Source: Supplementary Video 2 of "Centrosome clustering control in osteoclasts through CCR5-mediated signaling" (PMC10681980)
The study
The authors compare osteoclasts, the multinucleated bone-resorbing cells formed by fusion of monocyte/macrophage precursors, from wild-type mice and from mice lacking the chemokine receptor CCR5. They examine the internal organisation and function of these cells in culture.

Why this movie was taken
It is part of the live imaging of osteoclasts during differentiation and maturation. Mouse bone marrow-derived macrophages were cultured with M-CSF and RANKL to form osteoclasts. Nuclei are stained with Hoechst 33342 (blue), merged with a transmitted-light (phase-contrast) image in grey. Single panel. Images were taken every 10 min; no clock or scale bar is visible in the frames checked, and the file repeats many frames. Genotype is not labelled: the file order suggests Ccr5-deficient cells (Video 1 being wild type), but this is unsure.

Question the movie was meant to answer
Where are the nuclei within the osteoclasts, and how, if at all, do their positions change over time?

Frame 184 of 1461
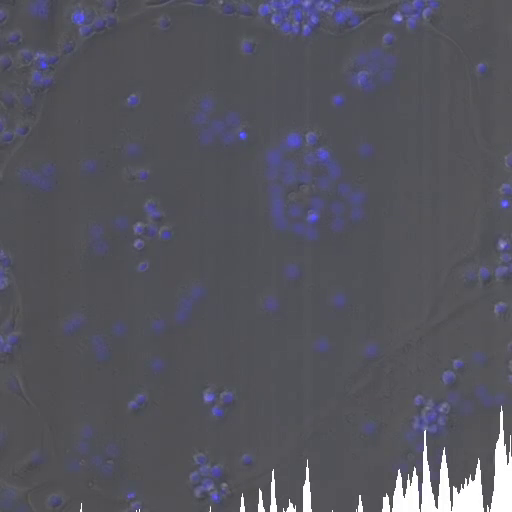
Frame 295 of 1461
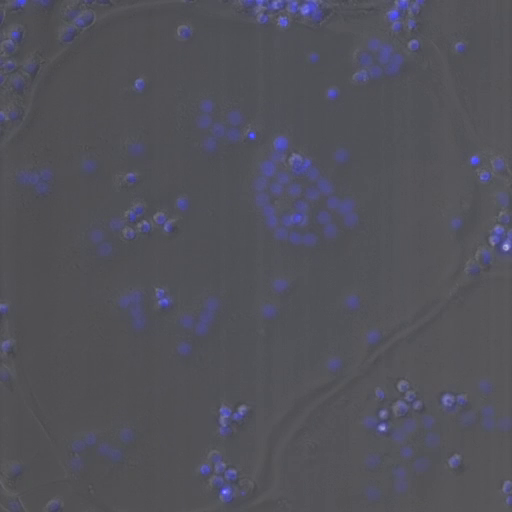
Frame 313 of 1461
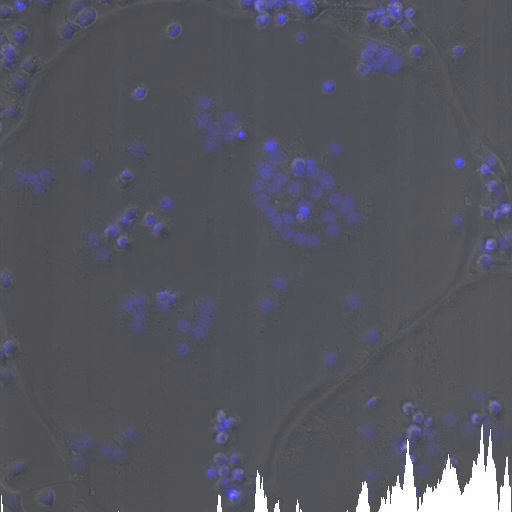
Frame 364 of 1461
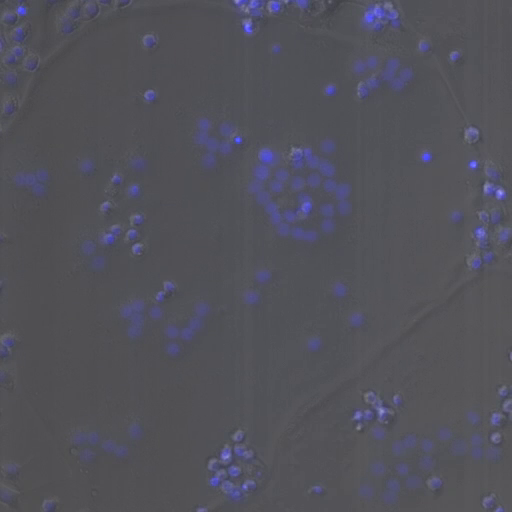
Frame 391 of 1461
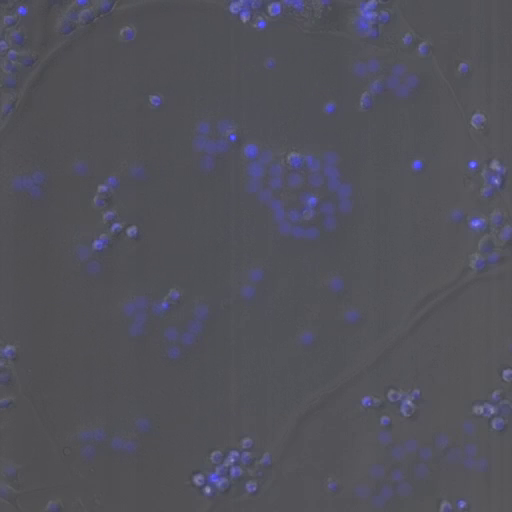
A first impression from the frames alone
Nuclei brought in by fusion stay in separate territories, and the left one later splits off near where it joined. The two nuclear sets gained by early fusion at the left edge and lower left do not disperse into the shared cytoplasm. The lower-left set remains a recognisable cluster until about 1063, when it joins the horseshoe. The left-edge set stays near its entry site for most of the movie and becomes its own clump at about 996-1063. One cytoplasm might be expected to mix its nuclei over many hours. This suggests that nuclei from one parent cell stay linked, perhaps through a shared microtubule or centrosome array, and that collapse may part the syncytium along old fusion lines. Individual nuclei were not tracked through every image, so continuity is inferred from position and group shape.

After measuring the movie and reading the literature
Fused-in nuclei stay grouped; parentage link unproven
In one giant bone-resorbing cell, nuclei brought in by two smaller cells stayed grouped for hours, but one group later merged with other nuclei and the final clumps did not follow the old fusion lines.

The test that would settle the claim, parental colour with labelled centrosomes, cannot be run on this movie. What follows concerns one osteoclast and two fusions.

Two small multinucleated cells fuse with the large one early on. The left dividing edge disappears between about frames 37 and 55, the lower-left one between about 106 and 145; loss of contrast was measured for the left edge. Of the two incoming groups, the lower-left can be followed: about six nuclei remain separate and compact for roughly 14 hours. The left group largely leaves the view around 706-907, so its continuity is inferred.

Some results favour a lasting tie. Lower-left nuclei move less relative to one another than those of the main ring: 15.8 pixels in six hours (95% interval 10.8-20.9) against 27.5 (24.2-30.4). In the horseshoe, newcomers from the left corner and long-term residents remain visible as two arms until about 685. Against a tie of parentage, the horseshoe area, which mixes residents and newcomers, is about as tight (18.1; 12.4-23.4), and near neighbours throughout the cell separate slowly. Slow mixing therefore does not require a parental link, although one is not excluded.

The proposed break-up along old fusion lines fares worse. One of the two donor groups does not part: it approaches the horseshoe from 144 to 67 pixels and merges at about 1027-1045. The left remnant forms with mononuclear cells, and a nucleus resident before the left fusion ends beside it. Two residents, far from either fusion site, form their own clump. Among tracked nuclei, the nearest neighbour before collapse predicted the final clump in 33 of 36 cases from frame 907, but these are mostly ring nuclei and include no assigned donor nucleus, so this does not test donors. Retraction, debris and compact bright nuclei arrive together, and filming ran until apoptosis; cell death is the inferred cause.

The paper shows part of this. The frames match its wild-type row in Fig. 2C, so the suggested knockout label is very probably wrong. Its spot maps include the lower-left group, and Supplemental Fig. 6B already draws several nuclear groups, each with a centrosome cluster, in one wild-type cell. Fusion between multinucleated osteoclasts is known (PMC3349023). Video 1 gave no fusion with a traceable group, and Video 3 is a lysosome close-up. What remains is a modest observation: one incoming cohort kept together for about 14 hours before merging. Its cause is untested.

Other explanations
1. Lasting physical link between nuclei of one parent (about 15%). For: lower-left group tighter than the ring, compact for about 14 h; arms of the horseshoe stay ordered for hours. Against: no tighter than the mixed horseshoe area; the group merges in the end. A link through clustered centrosomes regardless of parent is compatible with the paper and untested here.
2. Collapse along old fusion lines (about 5%). For: 1 of 2 donor groups, the left, forms a separate remnant. Against: the other merged; a resident ends beside the left remnant; a resident pair makes a clump with no seen fusion.
3. The cells overlapped and never fused (about 5%). Against: dividing edges vanish and a single outer edge follows, with contrast loss measured at the left edge. No membrane dye; the lower-left edge was not measured.
4. Fission into living daughters (under 5%). For: several separate islands. Against: no motile daughters or thin bridges seen; nuclei condense and clumps stay put.
5. Drift, duplicate frames or overlays (under 2%). Against: groups and single nuclei move in different directions.

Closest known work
Nearest: PMC10681980 (source, opened in passages): same movie, reports clustered nuclei and centrosomes and draws several groups per cell. Left as new: that one plotted group came in by fusion, keeps together for about 14 h, then merges.
PMC3349023 (opened in passages): multinucleated osteoclasts fuse with each other and split into multinucleated or apoptotic compartments by thin bridges. Same: fusion of multinucleated cells, partition of nuclei. Different: no tracking of nuclei by parent in the passages read; mode of splitting.
PMC11175614 (opened in passages): losing ninein abolishes centrosome clustering; bears on a possible link only.
PMC12863296 (opened in passages): centrosomal and nuclear-envelope microtubule organisers coexist in osteoclasts; bears on a possible link only.
PMC7938889 (search opening only): fission into living osteomorphs in vivo; unlike this collapse.
PMC13661916 (search opening only): fusion of osteoclasts from different precursors; nuclear placement not stated there.

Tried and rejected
- My earlier statement that donor nuclei are no more cohesive than others was too wide: they are tighter than the main ring, similar to the horseshoe area.
- My earlier statement that place predicts the final clump was too wide for donors: the test contains almost none of them.
- Global linking of all detections breaks where macrophages cross; only continuous tracks were used as single-nucleus evidence.
- Cohort tracking of the middle group lost three of ten seeds (24-74 missed images), with another missing 29; newcomers were followed by eye in checks.
- Left-edge exchange could not be tested: overlap and exit from the field.
- Video 1 nuclei were not tracked, so no genotype comparison is made.

